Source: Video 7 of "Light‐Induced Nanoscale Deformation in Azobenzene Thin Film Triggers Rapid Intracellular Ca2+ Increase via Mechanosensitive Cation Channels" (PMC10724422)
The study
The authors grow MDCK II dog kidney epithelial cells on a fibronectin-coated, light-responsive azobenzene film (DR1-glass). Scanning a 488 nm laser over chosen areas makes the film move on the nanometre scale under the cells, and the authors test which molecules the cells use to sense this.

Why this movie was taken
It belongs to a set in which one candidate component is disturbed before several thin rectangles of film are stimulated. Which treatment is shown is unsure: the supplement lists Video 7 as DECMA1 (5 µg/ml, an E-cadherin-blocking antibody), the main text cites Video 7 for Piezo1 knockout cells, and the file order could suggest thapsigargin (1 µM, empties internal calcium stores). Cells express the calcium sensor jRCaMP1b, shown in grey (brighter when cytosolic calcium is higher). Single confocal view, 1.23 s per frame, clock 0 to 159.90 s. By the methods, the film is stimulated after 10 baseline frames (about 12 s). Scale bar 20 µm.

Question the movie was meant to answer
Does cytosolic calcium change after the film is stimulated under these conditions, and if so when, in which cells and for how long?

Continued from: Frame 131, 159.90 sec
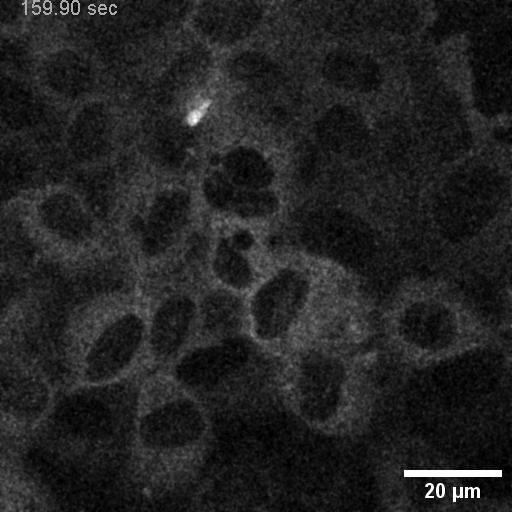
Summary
In resting MDCK II cells, pumps keep cytosolic calcium low; entry channels or internal stores can raise it within seconds. The sheet was mostly quiet until 11.07 s, apart from one spontaneous local rise in the upper central cell at about 4 to 9 s. At 12.30 s, as stimulation should have begun, calcium rose in at least five separate cells: right, left, upper right, a dim cell between left and middle, and the edge of the middle cell. Over the next 4 s it filled the middle and right cells and reached neighbours, including the upper central cell, the cell below the pair and cells up and left of the left cell. About ten cells responded.

The middle and right cells peaked at about 16 s, each near 190 to 200% above rest; the others reached about 30 to 90%. Calcium then fell smoothly, as export or store reuptake outpaced supply. Weak responders were near rest by about 25 s, the right cell by 34 s and the middle cell by about 40 s. No cell repeated a whole-cell pulse through 159.90 s, but small flickers of a few seconds appeared at the edges of three of the responders after 103 s.

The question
Yes, calcium changes under these conditions. It rises within about two seconds of the stated stimulation in the first cells and within about 4 s in the rest. Strong responses last about 20 to 25 s, weak ones about 10 s. The frames at 11.07 to 14.76 s show onset and spread, 17.22 s the first fall after the peak, 24.60 and 34.44 s recovery, and 55.35 s the return to rest.

Other movies of the paper help with comparison. In the one listed as normal conditions, more of the view responds and about 80% of the rise remains 20 s after peak; here it is gone by then. The movie listed as Piezo1 knockout is similarly brief (half-decay about 9 s, against 6 s here over the responding area), while the one listed as thapsigargin stays raised for over a minute. The behaviour here is thus unlike the listed thapsigargin movie, but does not separate E-cadherin block from Piezo1 loss. With one movie each, unmarked strips and different brightness scales, this is suggestive only.

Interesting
1. The response is brief compared with the normal-condition movie. The disturbed component may sustain calcium entry rather than start it. Moderately sure of the difference in duration, unsure of its cause. Test: repeat many fields with and without each treatment, and remove outside calcium after the peak to see whether late entry keeps the signal up.

2. The rise reaches neighbours after the first cells and crosses the upper central cell at roughly 10 to 15 µm/s, then stops about one cell out. Gap-junction or ATP relay may be working but weak, or outer cells may respond directly with a delay. Fairly sure of the order, unsure of the mechanism. Test: stimulate a single cell, with and without gap-junction or purinergic blockers, at faster frame rate.

3. Local flickers of about 20 to 40% recur at cell edges, at 103, 112, 120.5, 152.5 and 157 s, and margins that flicker late include ones that rose first after stimulation. These may be clusters of channels or store sites near adhesions; in other cells Piezo1 makes similar flickers where traction is high, and a minority come from stores (PMC6685976). Fairly sure they are real, unsure of their source. Test: image near the film with labelled adhesions, in calcium-free medium and in Piezo1 knockout cells.

